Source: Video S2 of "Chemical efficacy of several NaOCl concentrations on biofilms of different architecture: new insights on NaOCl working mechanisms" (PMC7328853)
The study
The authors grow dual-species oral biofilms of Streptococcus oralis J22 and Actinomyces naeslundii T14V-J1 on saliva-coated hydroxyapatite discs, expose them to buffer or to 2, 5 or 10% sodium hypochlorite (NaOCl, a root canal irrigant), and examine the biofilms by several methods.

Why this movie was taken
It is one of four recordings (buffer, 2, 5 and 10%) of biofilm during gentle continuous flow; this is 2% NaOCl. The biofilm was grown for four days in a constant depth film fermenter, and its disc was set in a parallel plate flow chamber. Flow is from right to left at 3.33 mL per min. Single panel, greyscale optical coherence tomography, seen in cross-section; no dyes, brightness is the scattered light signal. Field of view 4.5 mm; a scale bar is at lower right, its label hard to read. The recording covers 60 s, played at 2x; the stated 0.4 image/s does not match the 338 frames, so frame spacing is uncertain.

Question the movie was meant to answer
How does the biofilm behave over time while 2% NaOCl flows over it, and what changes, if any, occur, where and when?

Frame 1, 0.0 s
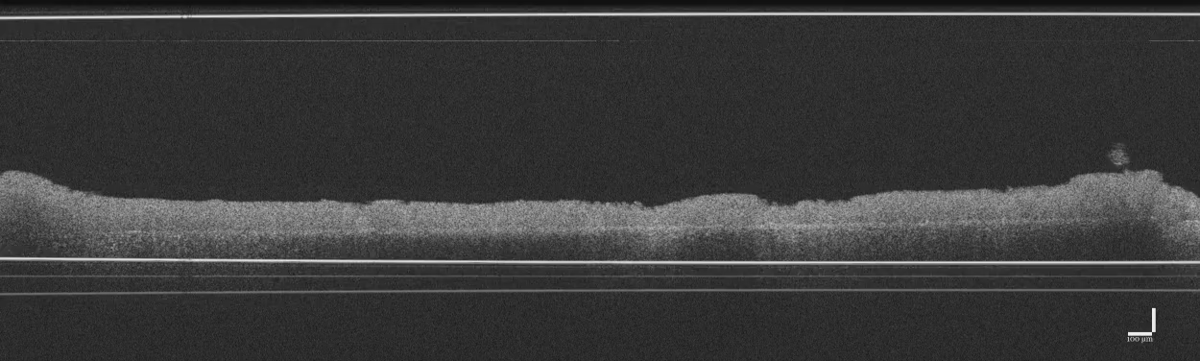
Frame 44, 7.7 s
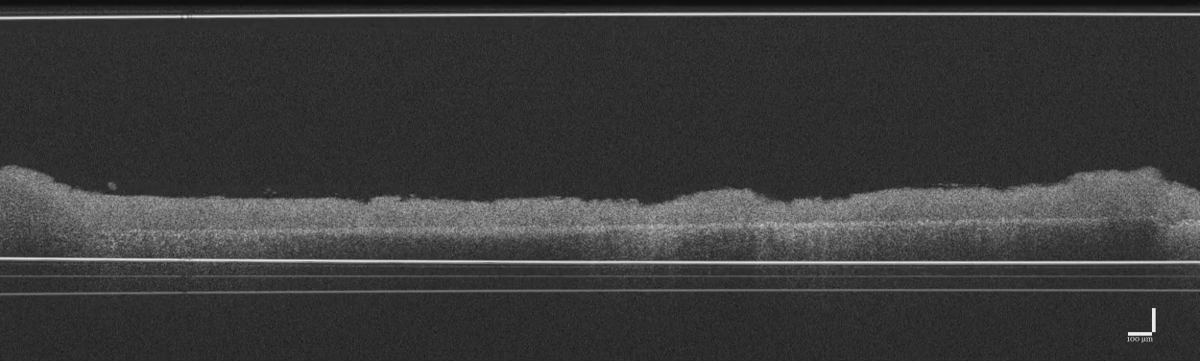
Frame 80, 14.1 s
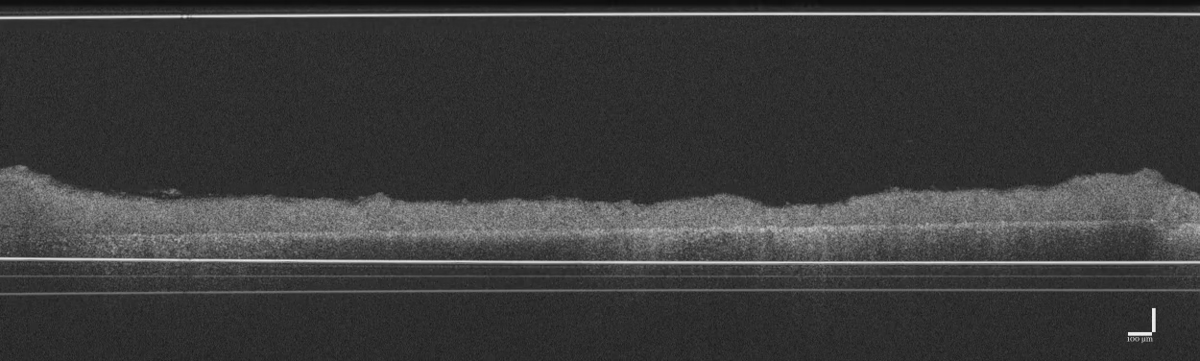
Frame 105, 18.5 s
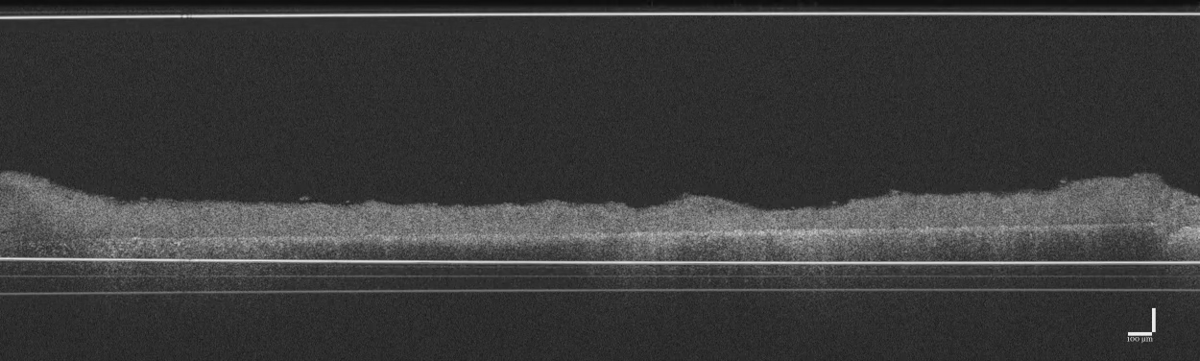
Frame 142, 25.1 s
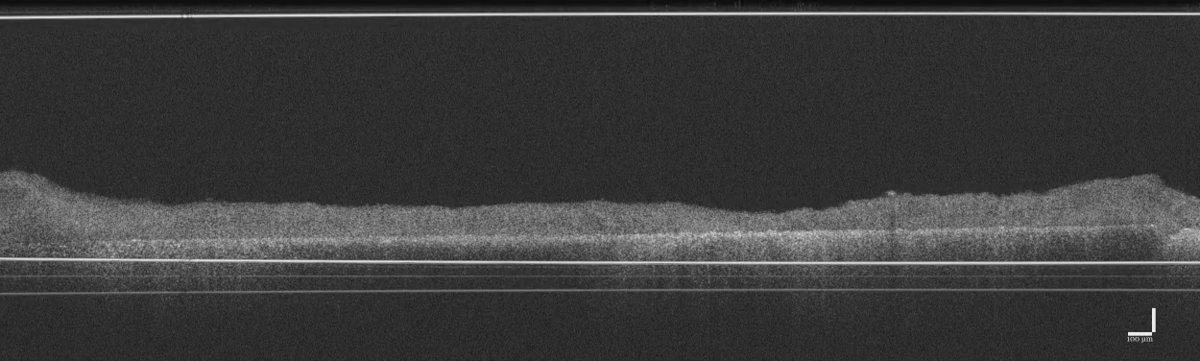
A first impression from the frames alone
Optical clearing runs from the top down and is nearly complete well before the biofilm fails mechanically. Seen: scattering falls at the surface first (about 20-30% by 14.1 s against 5-10% at the base, from the notes). All depths are similarly dim by about 33 s, yet the large cohesive loss comes only after about 41-47 s. Established: NaOCl is consumed by organic matter, so a reaction front is expected. Inference: the scatter loss may mark cell lysis or early matrix change, while loss of load-bearing crosslinks lags behind it, so dimming could give early warning of detachment. A clearer top also lets more light reach the base, which distorts the depth comparison.

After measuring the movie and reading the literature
Bleached oral biofilm dims before most of it thins
In one recording under 2% bleach the biofilm dims through its whole depth, the top moderately ahead of the base only in mid-course, and most columns dim before they thin; but one weak spot thins during dimming, and abrupt jumps in the recording fall at the end of the dimming and the start of the large loss.

Limits first. The full attenuation fit the first reader asked for could not be run because the grey scale is uncalibrated, and the movie has abrupt jumps at frames 143 and 265. Some of the measurements below go against the claim.

Biofilm under flowing 2% bleach loses its light scattering. This is seen: the background is flat, and the buffer biofilm does not dim at its top.

Is it top-down? Raw grey exaggerates this. By frame 138 the plateau top has lost 19.5 grey and the base 4.7, but the disc beneath has brightened by 19, because a clearer layer passes more light to the base. With the disc as reference, there is no top lead at first: top loss exceeds base loss in 3 of 31 columns at frame 41 and 7 of 31 at frame 61. Later it does: 31 of 31 columns at frame 121 by fraction of final clearing, 25 of 31 by absolute loss, where the gap is under 4 grey. The fraction depends on a final level beyond the jump; scaled to the level before it, the lead shrinks to 0.92 against 0.83. The depth slope inside the layer, which needs no disc reference, flattens to zero and turns negative again, as a passing dim-top state would, though the return also spans the jump. A mid-course top lead appears in 38 of 39 columns in 5% and 16 of 17 in 10% NaOCl. These are neighbouring columns in one disc each. A diffusing, consumed oxidant fits, but is inference; a sharp front is not seen.

Does clearing finish before failure? In order, in 31 of 32 measurable columns. Against this, four trough columns thin by 15% before frame 142, two of them unmeasurable for clearing, and 10 of 44 columns clear but never thin by 15%. The first jump takes part of the base clearing and the second coincides with the start of the large loss, so 'well before' has no value in seconds. Whether the jumps are edits or missing time is unknown.

Does dimming warn of local failure? Not shown. Rho is 0.40 in 2% and -0.22 in 5%. A pre-existing low spot, flow and bubbles are likelier. Lysis against matrix loss is untested: nothing was stained during flow, and the paper's static stiffness data for 2% show no general softening (Fig 4).

The source paper uses these movies only for bubbles but already treats low-grey material as a disrupted forerunner of dissolution. PMC9325035 follows that layer in time under flow to cohesive failure. What remains new is corrected depth timing, the column counts and the caution about jumps: a new case of a known kind.

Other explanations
1. Shadowing alone (uniform clearing, base masked by extra light). For: correction roughly halves the raw contrast in 2% (0.64 against 0.21 becomes 0.65 against 0.44), and early frames show no top lead. Against: mid-course lead in 29-31 of 31 columns by fraction, slope overshoot, 38 of 39 columns in 5%. 0.2 as the whole story in 2%.
2. Instrument drift. For: the disc image sinks ~10 px and returns; buffer base +4 and disc +6.5. Against: flat background, mirror line moves 1 px, buffer top does not dim. 0.05 for the dimming; it plausibly explains the apparent base-first state at frame 41, which shrinks when the drift is removed.
3. Swelling dilutes scatterers. For: plateau 32 to 39-42 px by frames 185-215; expansion reported in PMC9325035. Against: about 20 grey corrected loss by frame 121 with ~12% thickening. Contributor 0.4; sole cause 0.1.
4. Lateral creep brings other material into the column. For: ridges drift left in the thickness map. Against: clearing is nearly simultaneous over plateau and upstream shelf. 0.15.
5. Geometry, flow and bubbles set where it fails; clearing is a shared earlier step. For: thinning starts in one trough during clearing, 10 of 44 columns clear but never thin by 15%, no correlation in 5%. Against: rho 0.40-0.56 in 2%, from non-independent columns with t80 clustered on the jump. 0.6.

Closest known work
Nearest: PMC9325035 (opened). Same species pair, flow OCT, 2% and 5% NaOCl with or without HEDP, 8 min. Same: follows in time a low-grey layer 'that easily detaches' and a coherent layer, describes a coherent-to-'more viscous-fluid like' change, expansion, limited penetration of 2%, and later 'critical cohesive failure' (300-480 s). Differs: threshold classes, and no shadowing-corrected depth timing or column-by-column clearing-to-thinning test in the passages read. What is left as new: that depth timing, the per-column order with its exceptions, and the jumps.
PMC7328852 (opened): 2% NaOCl on the same CDFF biofilm, static; low-grey layer detaches at an air-liquid interface; upper layers thought to go first.
PMC7328853: source, opened.
PMC10093742 (opened): layer-by-layer removal of Listeria biofilm, confocal.
PMC3433435 (search opening only): real-time confocal of peracetic acid in biofilm.
PMC10265837 (search opening only): depth-resolved OCT attenuation.
Stewart et al. 2001 (alkaline hypochlorite penetration): only seen in a reference list; not read.

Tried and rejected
- Raw grey depth comparison: rejected, disc brightens 10-25 grey.
- Grey percent as scatter percent: rejected, display appears log-compressed.
- dB calibration from speckle SD: not possible, noise-floor SD 4.1 does not fit unaveraged speckle.
- Full depth-resolved attenuation inversion (the test the first reader asked for): not run, grey-to-dB scale unknown; disc reference and in-layer slope used instead.
- t80 as a per-column predictor: rejected, clusters at frames 131-147 around the jump at 143.
- Frame spacing and gap in seconds: not measurable, jumps and inconsistent stated rate.
- Stain, oxidant and stiffness tests, replicate discs: cannot be run on these files.
- Interface tracker fails under the bubble shadow (x ~900-940, frames ~190-245); bands undefined in thin layer. Thick ridge fractions (x 80-180) use few columns and wide intervals.
- Buffer tracking settled slowly (40 to 35 px), so its drift of +4 to +6.5 grey is uncertain; results given with and without it.

